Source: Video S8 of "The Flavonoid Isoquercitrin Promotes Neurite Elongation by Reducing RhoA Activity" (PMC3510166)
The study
The authors culture NG108-15 cells, a mouse neuroblastoma/rat glioma hybrid line, with the plant flavonoid isoquercitrin, and test what it does to cell shape and neurites and whether Rho GTPase signalling is involved.

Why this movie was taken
It demonstrates how the Cell-IQ software segments and counts cells in the time-lapse images. Cells were seeded on a laminin-coated surface in medium with 10% serum, and isoquercitrin (40 µM in the methods) was added one hour later. There is one panel: a grey transmitted-light view with a software overlay. Red dots mark what the software takes as nuclei; blue lines mark what it takes as neurites. These are computed marks, not fluorescent labels. The paper does not explain the darker band around the image edge. The caption says 48 hours of incubation were analysed; the printed clock (bottom left) starts at 0h 00min and reads about 41 h in the last usable frame. One imaging cycle took at most 12 min. No scale bar is visible.

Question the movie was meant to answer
How do cell number and neurite length per cell, as marked by the software, behave over time in isoquercitrin?

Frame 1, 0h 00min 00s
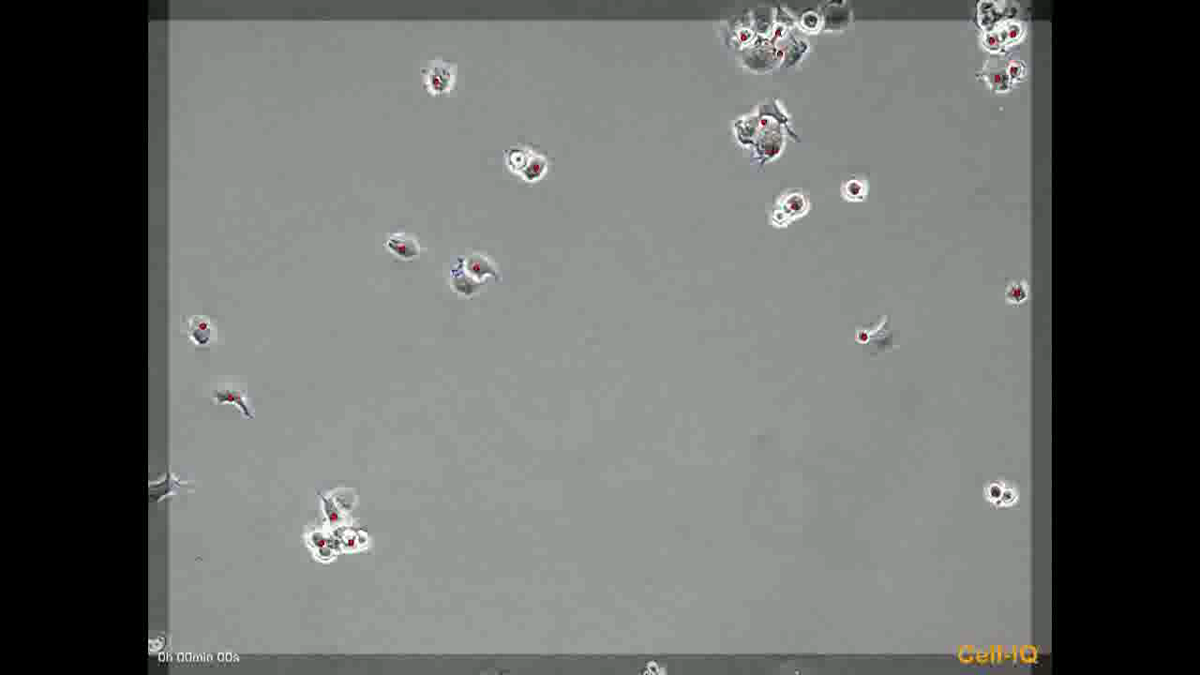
NG108-15 cells are neuroblastoma/glioma hybrids that keep dividing in serum but can also behave like young neurons. Their integrins grip laminin, and actin-driven protrusions at the cell edge can be stabilised by microtubules into neurites. In other neuronal lines, Rac and Cdc42 generally promote such protrusion, whereas RhoA, acting through ROCK and myosin, contracts the cortex and retracts neurites; serum lipids such as LPA activate RhoA. Isoquercitrin is being tested against this balance, with software-marked nuclei standing in for cell number and marked processes for neurite length.

At clock zero the culture is sparse and still attaching, as expected soon after seeding. Many cells remain rounded, their thick bodies giving bright phase halos, singly, in pairs or in clumps that may be incompletely dissociated cells, recent divisions or adhesion between neighbours. A few have begun to flatten and polarise: one elongated cell extends a tapering tail, and some clumps put out short processes. No long neurites or network exist yet. The counts are approximate even here, since one rounded pair carries no nuclear mark, clumps seem under-marked, and some neurite marks lie on ragged cell edges. Any drug effect must be judged from later change, and this movie has no untreated control.

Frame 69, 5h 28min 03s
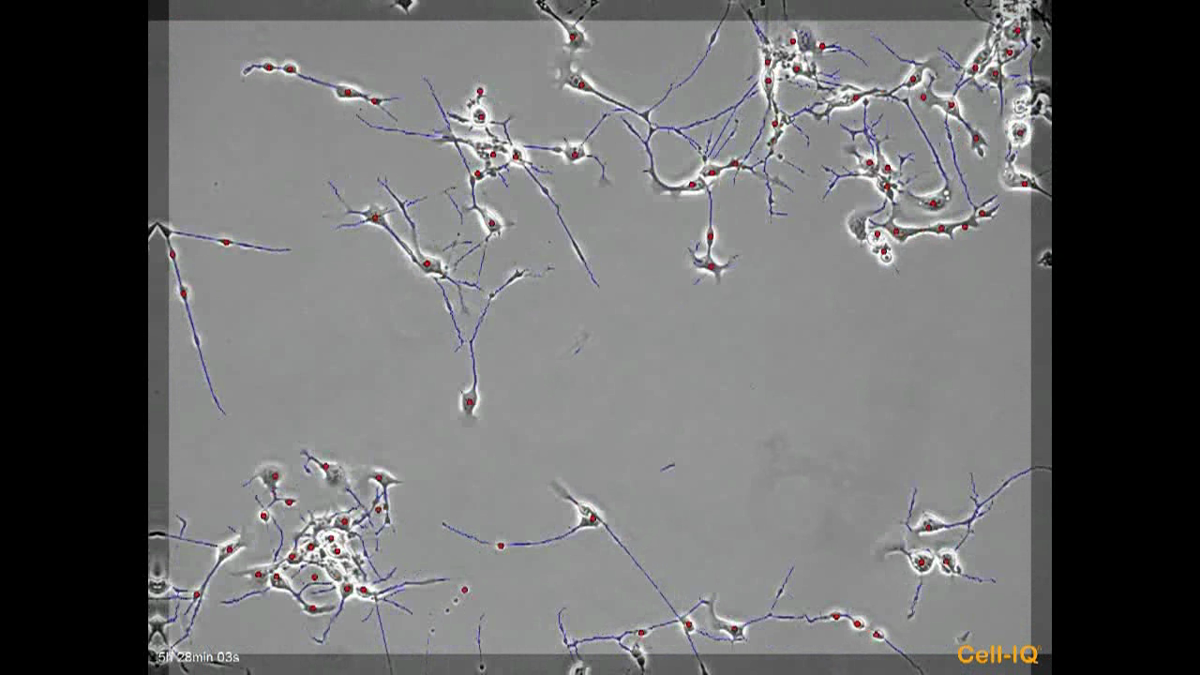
The cells have gone from attaching to extending neurites. By about 1 h most had flattened and sprouted several short processes, and by 5.5 h many carry long, branched neurites that link the upper clusters into a loose network. Such growth probably combines actin-driven growth-cone advance on laminin with microtubule filling of the shaft, with Rac/Cdc42 outweighing RhoA–ROCK contraction despite the serum; laminin alone could produce this.

Outgrowth is not one-way. A cell on the right apparently crept toward the upper network, trailing a long beaded process that had largely withdrawn by about 4.6 h, so extension and contraction coexist. The lower-left clump stayed compact while radiating neurites, and its cells later spread outward.

Marked neurite length per nuclear mark rises steeply only in the first 1.5 h or so, then levels off, because total length and nuclear marks climb together. The marks rise roughly threefold, too fast for division alone: clump spreading and arrivals from outside the field contribute, but marks also sit on swellings along thin neurites, so the earlier undercounting is now joined by overcounting, which would lower measured length per cell.

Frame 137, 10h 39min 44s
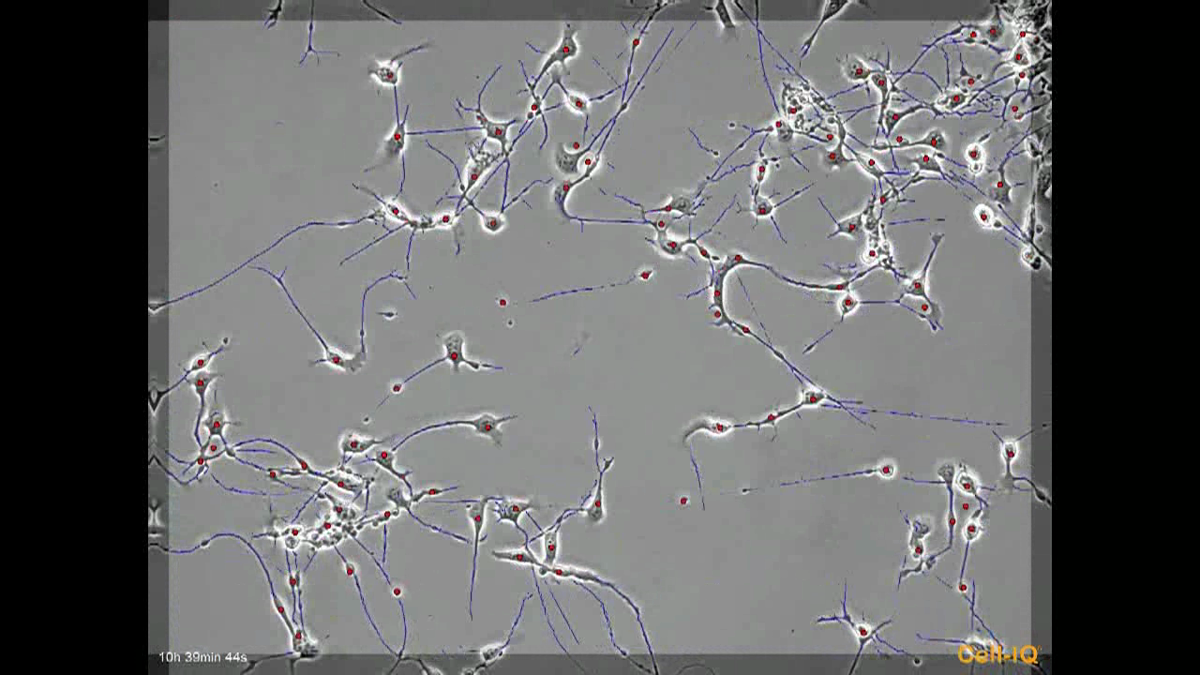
The cells are now dispersing, and their migrating bodies make some of the longest neurites. One cell left the upper network between 5.5 and 8 h, its front leading while an arcing process stayed anchored behind. By 8.7 h it had met a chain of cells coming down from the right-hand cluster, and a thicker bridge now runs there. A rounded cell likewise moved rightward across the lower field, drawing out a thin, beaded trailing fibre. Probably the rear adhesion holds on laminin while actin and myosin pull the body forward, so my earlier account, centred on growth-cone advance, was incomplete.

These links are temporary. Another cell joined the lower-left group while its tether thinned to dots by about 8.7 h, then disappeared. That group has spread into a looser network.

Nuclear marks increase much less than before. Rounded cells might be dividing, but I cannot confirm a division. Marks without bodies and unmarked gaps in beaded fibres still blur neurite length per cell.

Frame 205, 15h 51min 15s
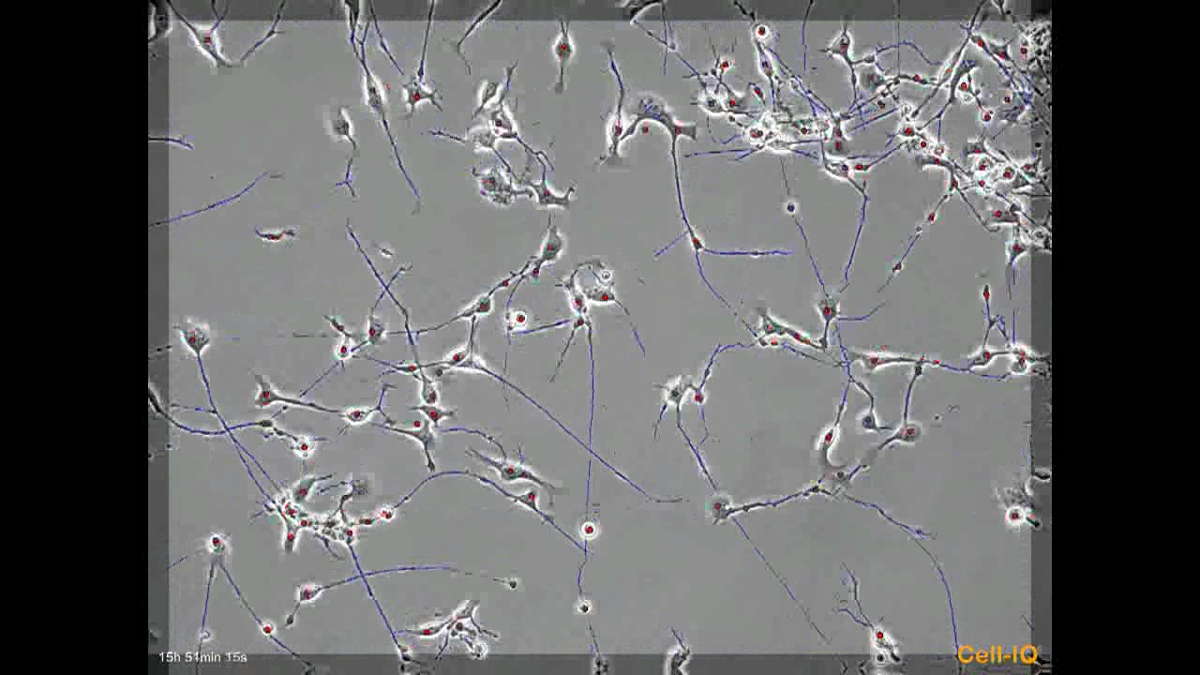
The cells are still relocating, so the network is being remade rather than simply growing denser. From about 11.5 h, cells leave the lower end of the right-hand network as a chain, then spread into a looser group in the formerly empty ground below it. The link behind them thins into a beaded strand, and by 15.9 h it no longer visibly joins the two groups.

A lower-central neurite supports body-towed lengthening. Its far tip stays almost in place from about 14 h while the cell body apparently moves away toward the upper left, about doubling its length in two hours. Probably the tip adheres to laminin, actomyosin pulls the body, and microtubules and added membrane let the shaft extend. Long neurites therefore need not mean that RhoA–ROCK contraction is switched off.

Nuclear marks rise only slowly, by roughly a tenth over the interval, and marked length per nuclear mark shows no clear change, so towing and loss of processes roughly balance across the field.

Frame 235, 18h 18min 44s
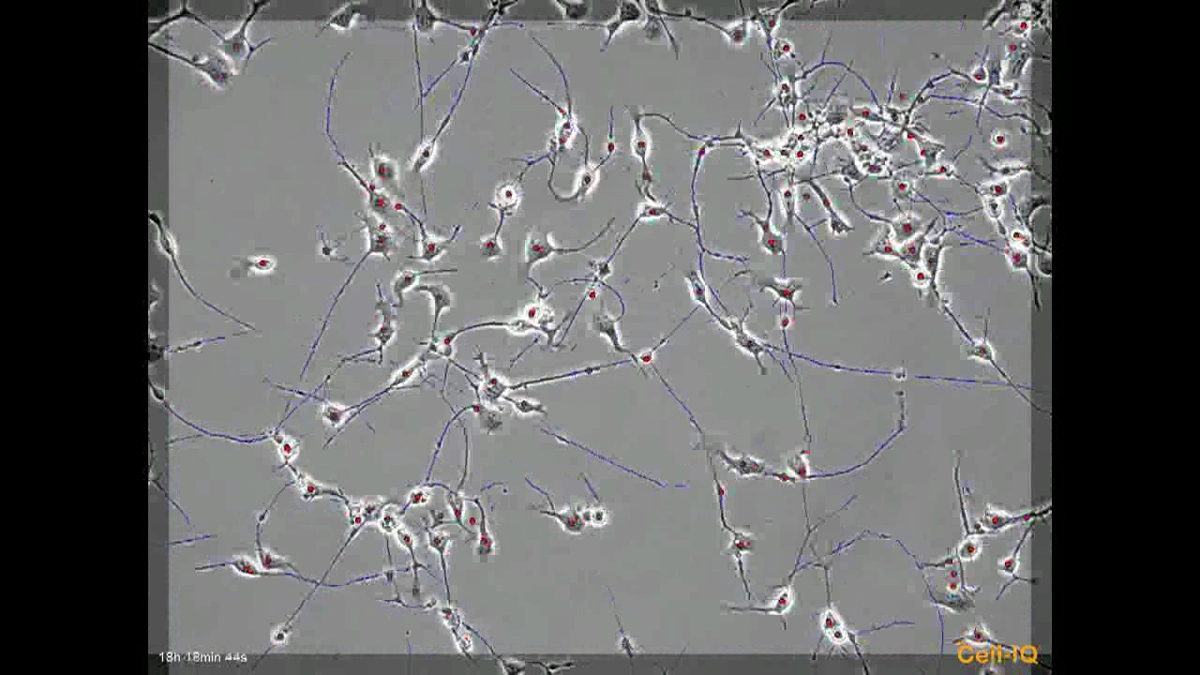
The cells keep loosening their contacts, and their migration strips some processes of the bodies that made them. The upper-left clump opens into a ring by about 17 h, then separates into individual cells. Below the right-hand network, bodies leave the former chain and its bridge thins into a long fibre, bearing one small swelling where there were cell bodies.

The lower-central neurite keeps its far tip almost in place, but from about 17.5 h its near end no longer visibly reaches a cell. Probably the tip still grips laminin while the shaft has broken or thinned below visibility, so measured length can include a process its cell has left.

A small swelling steadily descends a fibre beneath the right-hand network. It may be a travelling varicosity, moved by microtubule motors or membrane tension, or a small migrating cell. It is usually marked as a nucleus, so a varicosity would inflate the count, which shows no clear rise.

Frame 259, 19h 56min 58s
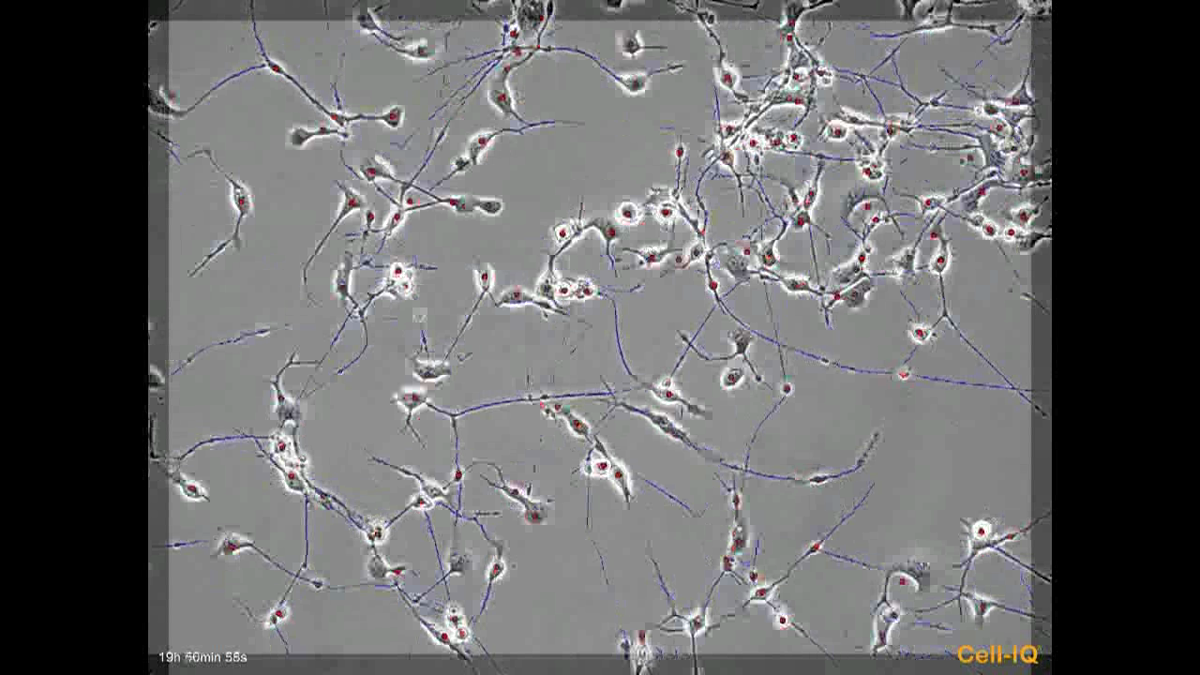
The cells are reorganising by pulling on one another as well as crawling. The diagonal chain through the centre disperses by about 19.7 h, and its neighbourhood empties as central cells gather into rows of bodies beside the spreading right-hand network. One rounded cell approaches that network along a straight process that shortens, probably actomyosin retraction reeling the body in.

Below, a cell travels far leftward until about 19.4 h, drawing out the curved fibre behind it; the fibre's far tip slips back only slightly. Towing thus lengthens neurites here too. The thick central cable persists but gains a taut fork at its left end, a sign of tension.

In the left-centre, a cell stays rounded from about 19.1 h and ends as two touching bodies, a probable division, though an arrival cannot be excluded. The descending swelling is now rounder and its fibre bends there, favouring an adherent small cell, still unproven. Another swelling, unmarked before, now carries a nuclear mark without moving.

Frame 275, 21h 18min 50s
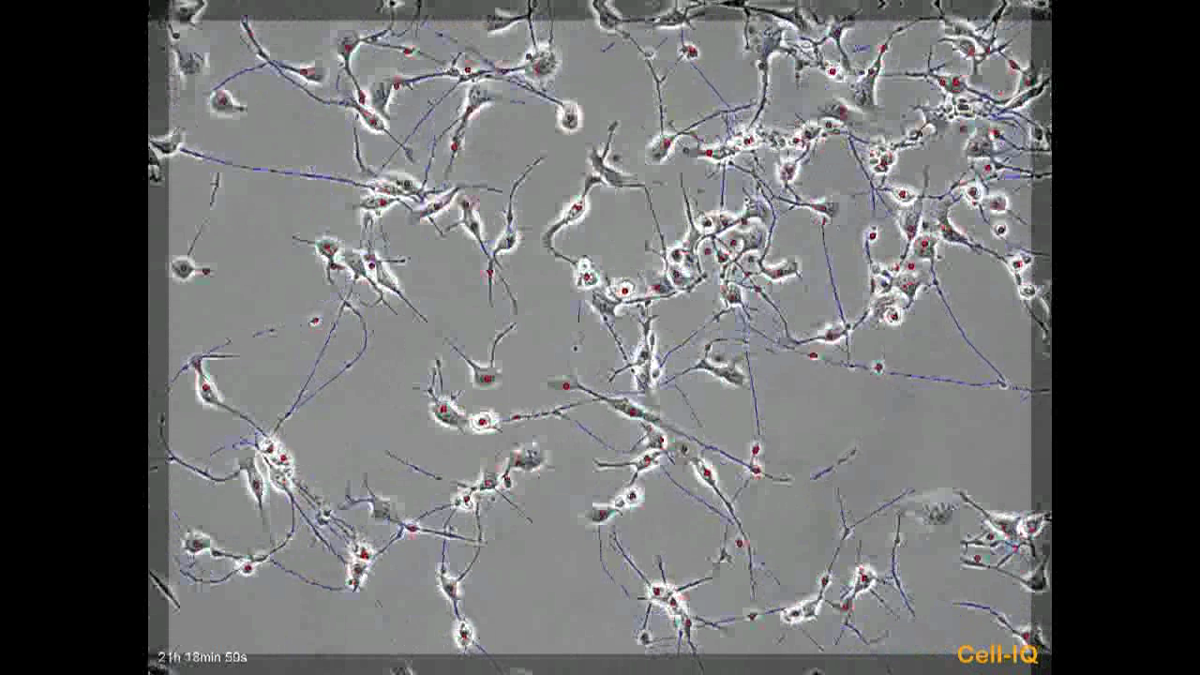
The cells keep pulling on the network until some links shorten or fail. In the central cable, the body at the left end rounds up by about 20.8 h and advances toward a junction that stays nearly in place, so the stretch between them shrinks to about half by 21.3 h; the fork beside this body had already let go by 20.5 h. Probably actomyosin shortens the shaft while the body moves along it, the reverse of towed lengthening. Beyond the junction the original cable is displaced rather than reeled in, as other cells move across it.

The curved fibre below holds until about 21.0 h, but by 21.3 h its outer end lies as a separate fragment, broken or too thin to see: another process possibly left on the laminin.

Clumping proves reversible. Central cells round up together by about 20.5 h, mostly elongate by 20.8 h, then regroup as a compact ring with cells apparently arriving from the upper network. Rounding alone therefore cannot identify division here.

The descending swelling nears the lower fibre; another creeps back toward the network. A broad, flat cell in the lower right is briefly speckled with neurite marks, then goes unmarked, so spreading also distorts measured length.

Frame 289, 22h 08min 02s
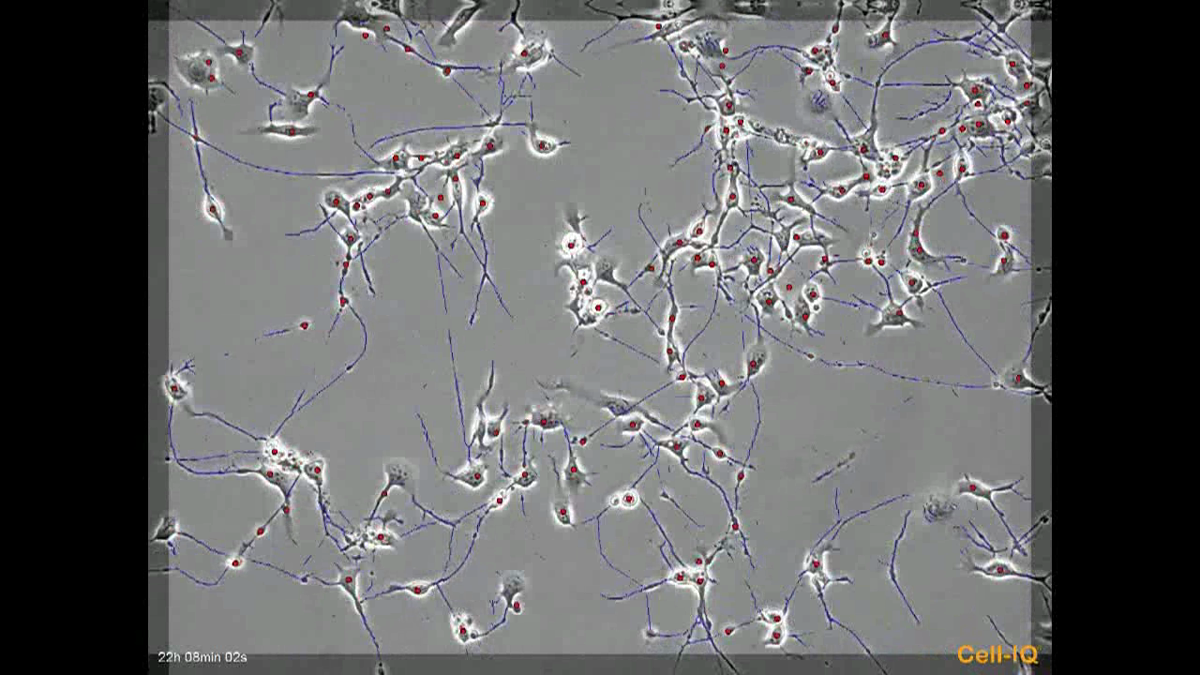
The cells turn the compact ring into open chains, again mainly by rearranging existing contacts. By 21.6 h the ring has stretched into a row, and by 22.1 h the row has parted: rounded cells gather on its left, joined to the rest only by thin processes. On its right, elongated cells form a continuous column between the upper network and the central cable, mostly in the last 16 min. Such speed fits actomyosin-driven crawling along neighbours and their neurites, with weak, quickly exchanged adhesions, better than new growth.

In the left-centre, a body has shifted downward and a long, thin fibre now spans most of the gap to the upper-left group, probably another towed process.

Other processes are lost or stranded. One of two strands above the lower-left group disappears. The earlier fragment stays put and marked, and a second body-less fibre lies near the lower-right cells, supporting adhesion to laminin. A nearly isolated swelling keeps its nuclear mark although its fibre has mostly gone, so the count may include cell remnants.

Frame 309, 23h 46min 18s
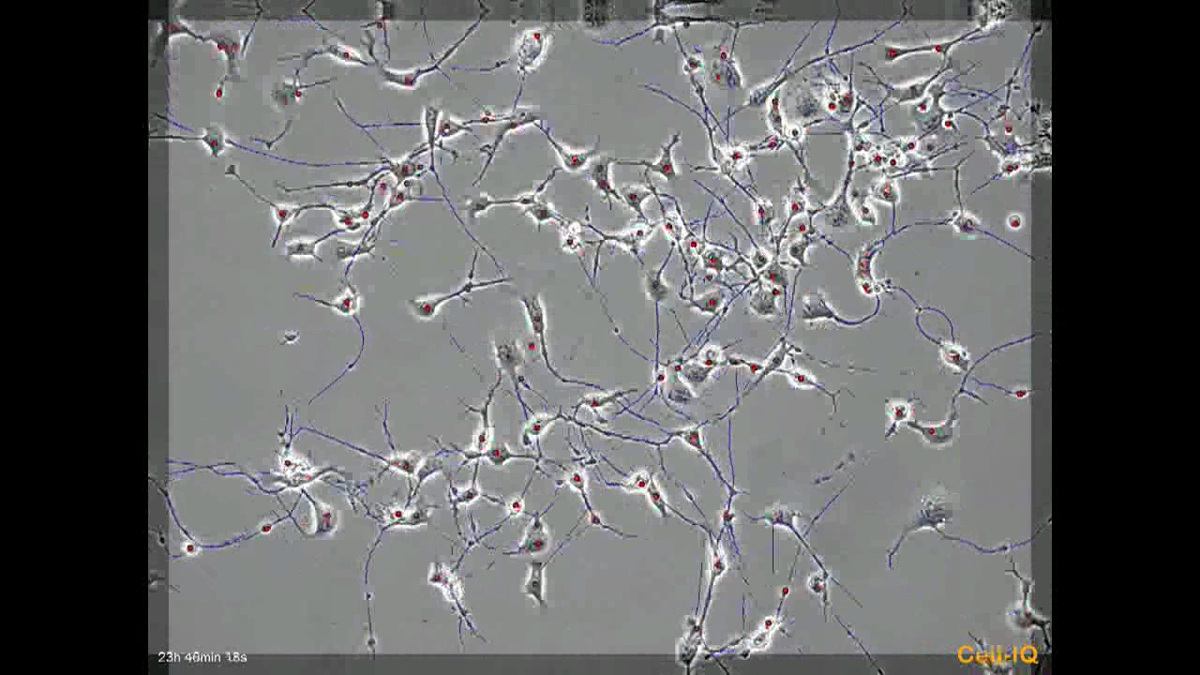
The culture is now dividing as well as rearranging, and this is the clearest division so far. Near the upper-left corner a flat, isolated cell rounds up by 22.4 h, stays round for at least half an hour, and becomes two touching round cells by about 23.2 h; no round pair remains by 23.5 h, so the daughters probably re-spread. The flat mother already carried two nuclear marks, so the count need not rise when she divides. Another round cell, at the right, stays single throughout, perhaps arrested, loosely attached or dying.

Meanwhile the rounded central cells swing up and left into a row that meets the upper-left group by about 22.7 h; the bridge then opens into elongated cells. Bodies also leave the column above the central cable, leaving long fibres across the gap, again consistent with towing.

Body-less processes differ in fate. The upper fragment persists. The lower-right fibre reaches its broad, flat neighbour at about 23.0 h, lies apart from it again at 23.2–23.5 h, and is joined to it, shortened, by 23.8 h, so it may be that cell's own process with a thin, barely visible base rather than a stranded one. The isolated swelling loses its nuclear mark though a small remnant stays.

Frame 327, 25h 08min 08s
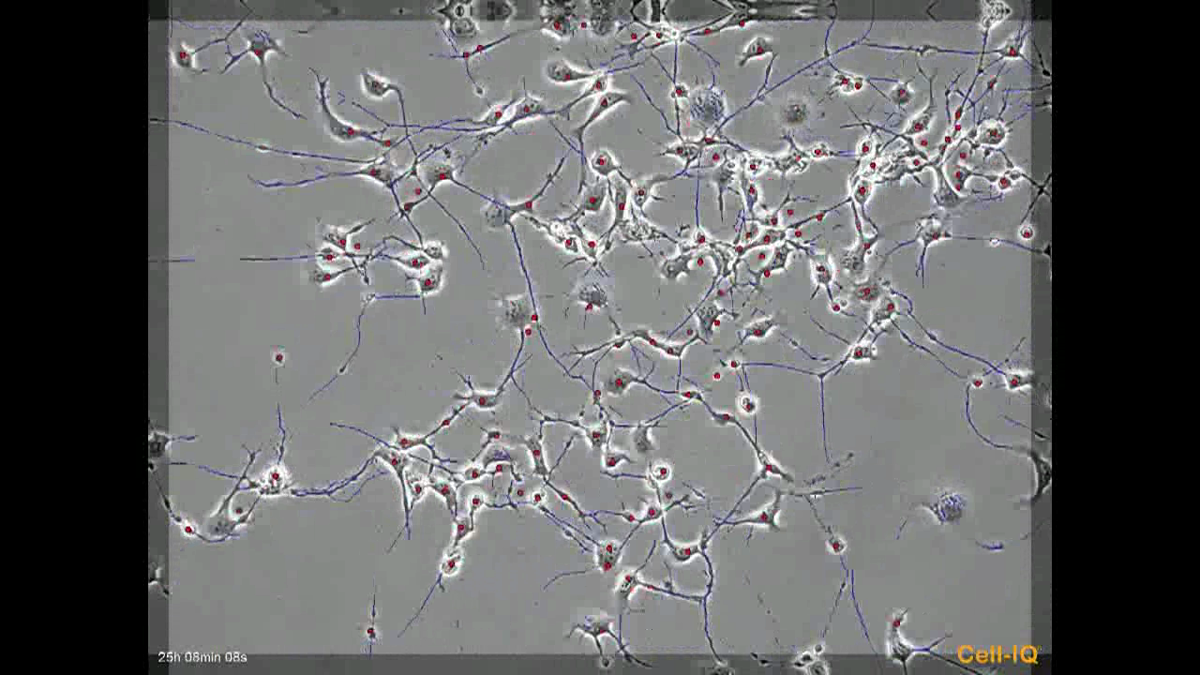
The cells keep using their neurites as tethers while sorting into chains around body-poor spaces. In the right-hand network one row of bodies forms by about 24.3 h and another tightens below it by 24.9 h; probably weak cell–cell adhesion and actomyosin tension draw neighbours into line.

Migration again makes long fibres. An elongated cell between the upper and lower groups apparently crawls upward and is tethered by a long process by 24.9 h. Another leaves the left-centre group, heads left from about 24 h and has left the field by 25.1 h, with interrupted marked fibre along its path. Departures therefore lower the count without death.

The broad lower-right cell loses its long neurite, leaving a marked fragment, while its flattened surface gathers neurite marks: morphological loss can score as length. The isolated remnant regains its nuclear mark, so it is intermittently counted. The right-hand round cell remains single, making ordinary mitosis less likely.

